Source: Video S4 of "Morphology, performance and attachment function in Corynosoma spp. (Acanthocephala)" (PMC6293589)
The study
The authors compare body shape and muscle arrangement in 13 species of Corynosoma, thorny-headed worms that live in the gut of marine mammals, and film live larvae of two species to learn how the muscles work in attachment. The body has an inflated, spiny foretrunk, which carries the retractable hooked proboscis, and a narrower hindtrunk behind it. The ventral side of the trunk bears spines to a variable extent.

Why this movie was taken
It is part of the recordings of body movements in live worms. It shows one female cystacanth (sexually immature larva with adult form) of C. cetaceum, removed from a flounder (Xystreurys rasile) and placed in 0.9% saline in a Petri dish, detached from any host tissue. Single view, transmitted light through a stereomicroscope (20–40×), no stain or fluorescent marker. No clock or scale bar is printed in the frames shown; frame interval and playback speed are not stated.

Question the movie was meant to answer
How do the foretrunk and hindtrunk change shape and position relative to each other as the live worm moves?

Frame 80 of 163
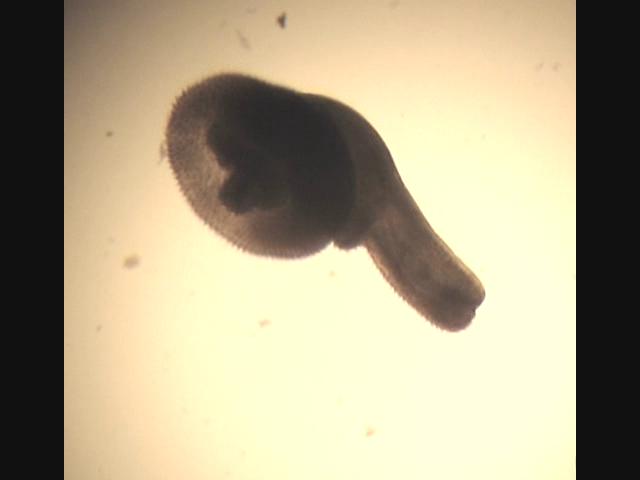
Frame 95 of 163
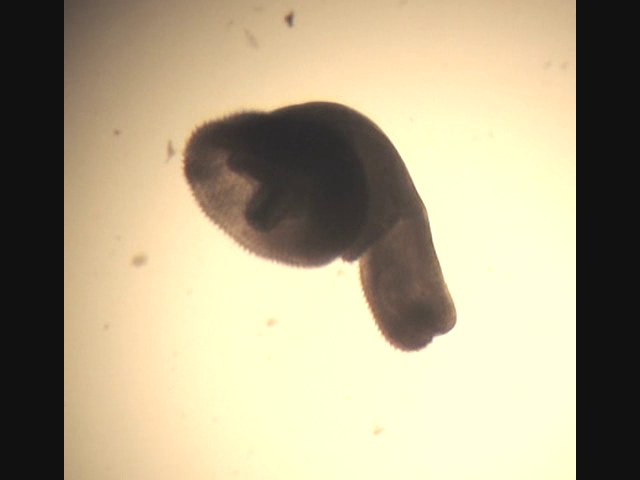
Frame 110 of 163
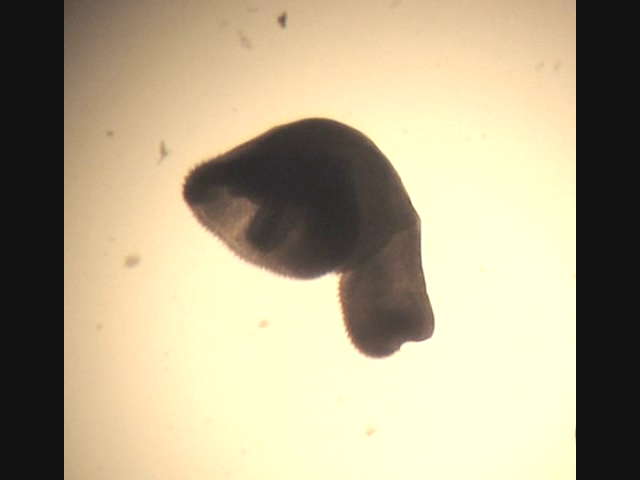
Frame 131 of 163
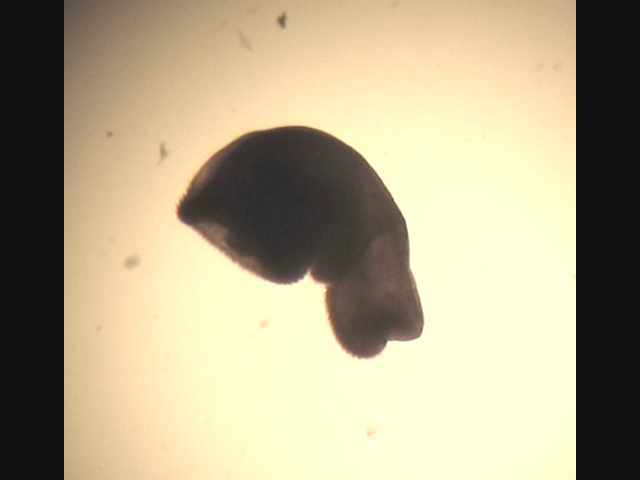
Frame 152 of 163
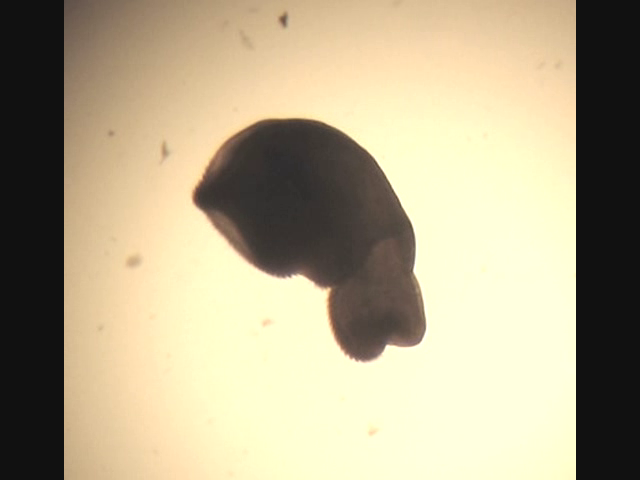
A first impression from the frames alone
The trunk bends at two sites that can be set independently, with a ventral fold as a movable segment between them. Seen: a ventral fold forms between two creases by about 80. It is squeezed nearly out of sight by 101-110 and reappears with an open cleft in front at 119-138. It then broadens into the foretrunk outline by 152-161, while the rear crease stays shut opposite a dorsal dent that sharpens in place. The background describes only two regions, which suggests one simple joint. Inference: bending can be held at the rear site while the front site is released, either by locally separate muscle or by passive buckling of a stiff wall at preset places. If active, the worm would have a third functional unit that can adjust how far the foretrunk faces the gut wall without losing hindtrunk contact.

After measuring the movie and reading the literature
One worm folds its belly at two creases
In one live thorny-headed worm filmed once, the tail is tucked down by closing a rear belly crease, and later the crease in front opens while the rear one stays shut, so the short fold between them shrinks and then broadens; what drives this was not tested.

The cause of the movement is untested. There is 1 bend, 1 worm and 1 view; spine tracking, the first reader's own deciding test, was not run. The fluid-filling test gave no support.

Corynosoma cetaceum lives in the stomach of marine mammals and holds on with a spiny disk, and females can also tuck the short hindtrunk under the body. This movie shows one tuck in a detached larva, in about 55 distinct images.

What is seen: two ventral creases bound a short fold. The front crease is present from frame 1. The rear one is shallow until about frame 70, then sharpens from -39 to -118 degrees by frame 91. The creases approach from 42 to 9 px by frame 115, then part to 35 px by 154. Over 136-163 the front crease opens while the rear stays shut: by 64 degrees against a 13-degree spread at fine scale, but only by 25 against 12 at coarse scale. The early softening of the front crease shows at coarse scale only. A dorsal dent deepens from -16 to -33 over 127-163. The two outline angles thus change separately in 1 of 1 bend.

Roll: hindtrunk and dorsal patches match well over 121-163, but foretrunk patches rotate and shift, and the earlier near-disappearance of the fold was not tested. Twist remains possible.

Interpretation: an independently set third unit goes beyond the data. The foretrunk turns only about 5-9 degrees relative to the hindtrunk, so the front crease opens mainly by local reshaping. I favour a pull by the ventral neck retractor closing a preformed rear groove, with mostly passive change in front. Dark content does spread backward, but the segment did not darken and outline area stayed constant, so refilling is weakly supported. Action of disk muscle D1 is possible and untested.

The source paper reports the tilt and 'a deep fold', credits the ventral neck retractor, and links folding to spine contact. Fig. 3a draws two notches with a segment between them; the other species drawn lack this. Fig. 4b shows the fold in section. Fig. 8 shows both creases but ends near frames 110-116. None of 3 C. australe movies showed a second crease in sampled frames.

Left as new: the different timing of the two creases and the late front opening, in one event. Earlier C. cetaceum papers (refs 3, 17, 29) could not be read. Tracking spines over several bends in two views would decide.

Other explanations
1. Separately controlled muscle at the front crease, e.g. disk muscle D1 lying close in front. For: the outline angles dissociate late. Against: no activity data, 1 event, foretrunk-hindtrunk rotation only 5-9 degrees. About 20%.
2. Roll or occlusion exposing the cleft. For: the disk goes from broad face to edge-on; foretrunk patches rotate and shift by up to 17 px; one view cannot exclude twist; roll was not tested before 121, including the near-disappearance at 106-115. Against: hindtrunk and dorsal patches match well over 121-163 (r 0.985-0.999), though outline contrast inflates r; the segment is drawn in the paper's side views. About 25%.
3. Segmentation scale: the late front opening is 64 degrees at fine scale but 25 at coarse. This lowers its size, not its direction. About 5% that it explains all.
4. Focus, splice or drift: rejected; duplicates are regular and changes are smooth, debris shifts only a few px.

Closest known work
PMC6293589 (source, opened) is nearest: same movement, one deep ventral fold attributed to VNR, double notch drawn in Fig. 3a. Left as new: different timing of the two creases and the late front opening, in 1 event.
PMC5863374 (C. cetaceum, opened by word search): no match for fold, hindtrunk or ventral.
PMC5657191 (Neoandracantha, abstract only, not opened): two trunk swellings, static, other genus.
The source's refs 3, 17 and 29 could not be reached and may already describe the double fold. Seven searches gave nothing closer.

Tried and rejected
Coarse +-12 px curvature merged the creases at 103-130; fine +-5 px separated them except at 109-112, and the two scales disagree on how much the front crease changes. Segment brightness, as a test of filling, came out against it or uninformative. Rigid registration, as a roll test, covered 121-163 only and cannot exclude foretrunk twist; its debris control was imprecise. Spine-by-spine tracking was not run and cannot now be run within the call limit. C. australe was compared by eye only.

